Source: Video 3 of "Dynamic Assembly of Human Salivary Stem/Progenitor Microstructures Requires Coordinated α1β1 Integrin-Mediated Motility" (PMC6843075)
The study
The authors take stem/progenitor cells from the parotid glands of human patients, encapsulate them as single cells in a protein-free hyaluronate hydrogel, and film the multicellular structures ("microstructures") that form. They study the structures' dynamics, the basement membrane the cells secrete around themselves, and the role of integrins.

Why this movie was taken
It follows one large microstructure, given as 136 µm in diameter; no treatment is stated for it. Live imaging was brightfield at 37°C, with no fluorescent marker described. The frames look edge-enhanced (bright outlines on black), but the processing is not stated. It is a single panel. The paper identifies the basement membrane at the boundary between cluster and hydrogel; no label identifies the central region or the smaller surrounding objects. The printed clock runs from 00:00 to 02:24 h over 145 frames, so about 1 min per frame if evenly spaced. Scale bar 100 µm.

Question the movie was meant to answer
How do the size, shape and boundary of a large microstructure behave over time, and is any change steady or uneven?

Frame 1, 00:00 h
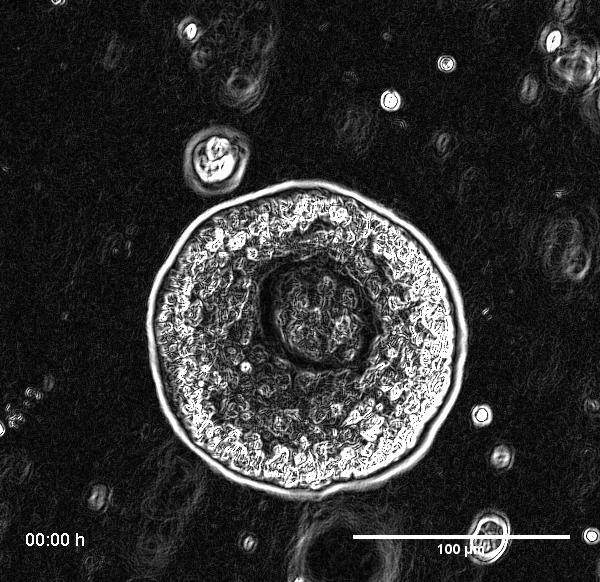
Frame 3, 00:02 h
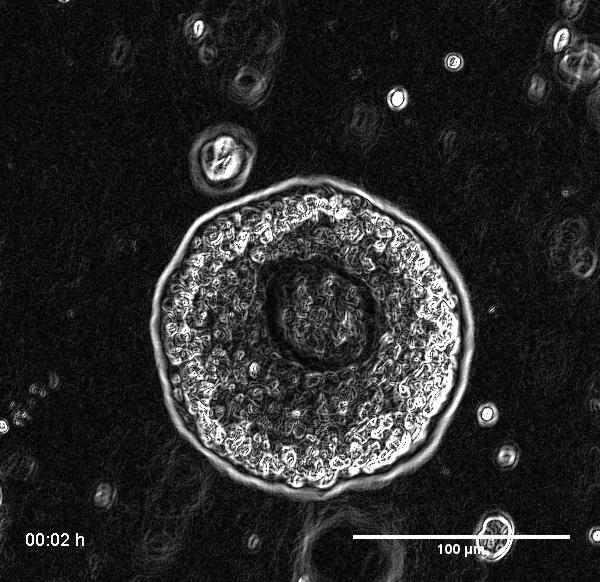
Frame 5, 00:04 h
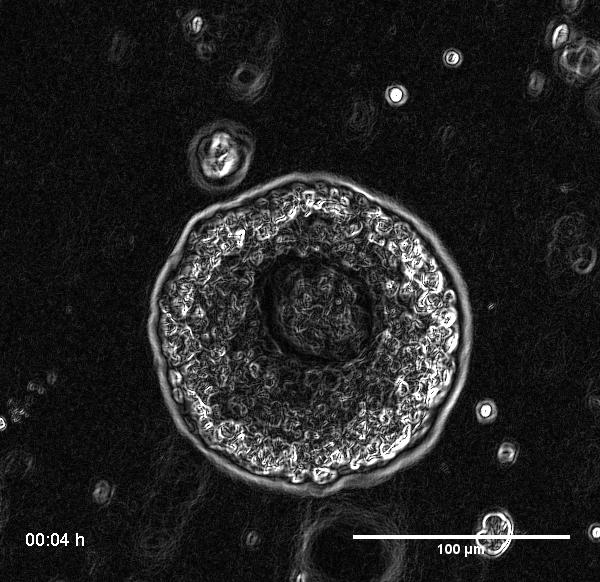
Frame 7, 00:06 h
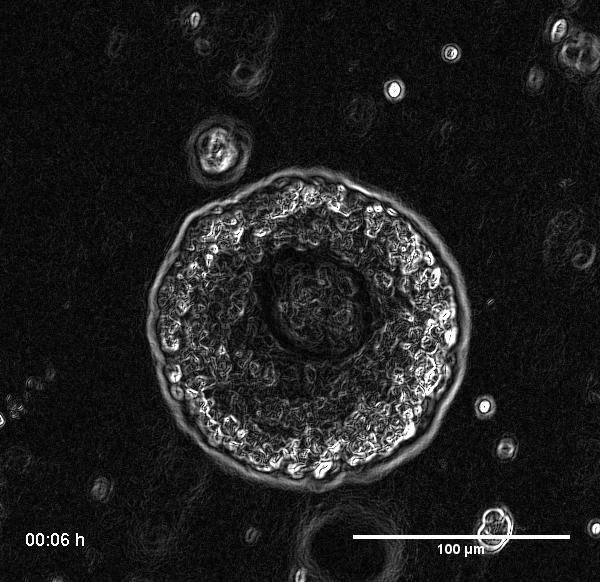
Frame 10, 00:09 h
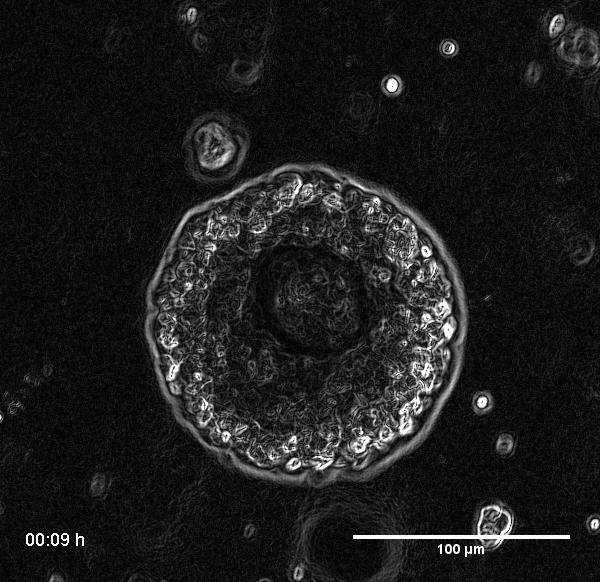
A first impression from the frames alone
Gel neighbours act as an independent volume gauge: they record the swelling but hardly any of the preceding shrinkage. The nearest neighbours move inward by under 1 µm while the outline narrows by about 8–9 µm, yet move out about 4 µm at about 90 µm from the centre during the burst. In an incompressible gel, the displaced volume is 4πr²u, about 0.4 million µm³. That is close to the gain of a sphere growing from 136.5 to 150 µm. The neighbours also move by 01:04, before the structure regains its initial apparent width. They therefore treat about 136.5 µm as the resting size, which is also close to the 136 µm in the background. Perhaps the structure was near that size throughout and the thick, defocused rim inflated the early outline. If so, the behaviour is a quiet baseline plus one jump, not slow contraction plus refilling. Alternatives are gel that relaxed its stress during the slow phase, or a weakly attached wall that withdrew. Simple refilling of a gap fits poorly, because the gel moved so early.

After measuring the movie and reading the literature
Surrounding gel confirms the jump, not the shrinkage
In one filmed salivary cell ball, neighbours in the gel were pushed outward by the amount expected when the ball suddenly swelled by about a third, but showed at most about a third of the slow shrinkage of its outline beforehand; why the two disagree (blurred focus, or real shrinkage the gel did not follow) could not be tested.

What cannot be settled comes first: no z-stack or focus calibration exists for this structure, so the cause of the mismatch below is inference, and no other structure could test it.

A ball of salivary progenitor cells sits in soft gel with single cells and a small cluster around it. If the ball changes volume while joined to the gel, these neighbours must move with it, by an amount falling as one over distance squared. They gauge size independently of how the ball's edge is imaged.

In this one structure the outline narrows from about 144 to 135.7 um by frame 60, then jumps to 149.6 um by frame 68. In the jump, five clean markers move out at 1.00+-0.02 of the predicted amplitude whichever one is dropped, and without lag; all 14 objects give 0.90. This independently supports the published one-third gain.

During the narrowing the same markers report only about 0-0.4 of the expected inward motion. A synthetic contraction is recovered at 1.04 and the real recoil after the peak is followed inward, so the gauge can see contraction. It is not perfect: after the jump, with the outline steady, it drifts by -0.078 million um3 per 44 frames using five markers and -0.027 using the nearest three, against a shortfall of 0.15-0.17. The result therefore rests mainly on three near markers.

A gap that opened and refilled is excluded, because the gel moves from the start of the jump. Two readings remain. One is that a blurred rim inflated the early outline: focus drifts, single cells sharpen and a neighbour's halo fades, and the raw t0 image has a thick dark rim. Against it, interior texture also contracts by 3.5% and a refocus-like step at frame 86 left the diameter unchanged. The other is real contraction, with the space filled by matrix or remodelled gel. I lean slightly to the first.

In the second usable movie both jumps push a single marker outward, but by twice the prediction; the missing inward motion is below resolution, and the touching neighbour's approach if anything favours real contraction.

The paper plots this structure and calls the narrowing a contractile phase, without using the gel. Its figure puts the jump near 5 h, so the movie clock probably runs five times too fast. Tracking gel markers around spheroids is established; what is new is one case in which they confirm the jump and question the contraction.

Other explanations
A. Real contraction with the space filled by matrix or remodelled gel. FOR: interior texture contracts; the paper reports contraction and matrix secretion; about 5 h by its figure. AGAINST: the filling must match the retreat and leave gel 17 um away nearly unmoved; no visible new layer. About 0.3.
B. Fluid gap opened then refilled. AGAINST: gel would wait until about 143.8 um and gain about 0.2 million um3; it moves from frame 61-62 and gains 0.42-0.44. About 0.03.
C. Attached gel that relaxed its stress: an attached gel must still move with the wall; needs A or detachment as well. About 0.03.
D. Narrower but taller at constant volume: still needs inward motion near the equator; z unknown. About 0.05.
E. Gauge drift or tracking error masking inward motion. FOR: drift of -0.078 (five markers) per 44 frames after the jump. AGAINST: -0.027 with the nearest three, against a shortfall of 0.17; synthetic recovery 1.04; recoil followed. About 0.1.
F. Jump as a focus artefact: rejected; independent objects on all sides move radially (tangential parts 0-0.7 um).

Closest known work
Nearest: PMC7192581 (opened): brightfield tracking of markers in gel around spheroids in the equatorial plane, exponent -2 for a linear elastic material. Same principle; differs in steady contraction in collagen, used for force, no sudden jump, no comparison against the spheroid's outline.
PMC6843075 (opened): same structure; contraction and 33% jump reported; no gel gauge.
PMC2645686 (opened): beads show agarose compressed around growing spheroids over 30 days; slow growth, density not displacement.
PMC4684506 (opened): detergent-swollen breast acini, clefts and membrane fracture; chemically induced, no gel tracking.
Left as new: in one structure, gel markers confirm the published jump and disagree with the published contraction. Other hits were read as titles and openings only.

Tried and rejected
All-object early fits (G, E, I cut by edge or refocusing). Halo radius of cells as a focus ruler: too noisy, cluster A values jump between 14 and 23 um. Interior texture as a size gauge: recovers the jump (0.095 against 0.098) but is off by 2-3% elsewhere. First Video_4 outline fit ran away, replaced by ellipses. Far markers B and C over long times: drift inward after the jump while the outline is steady.

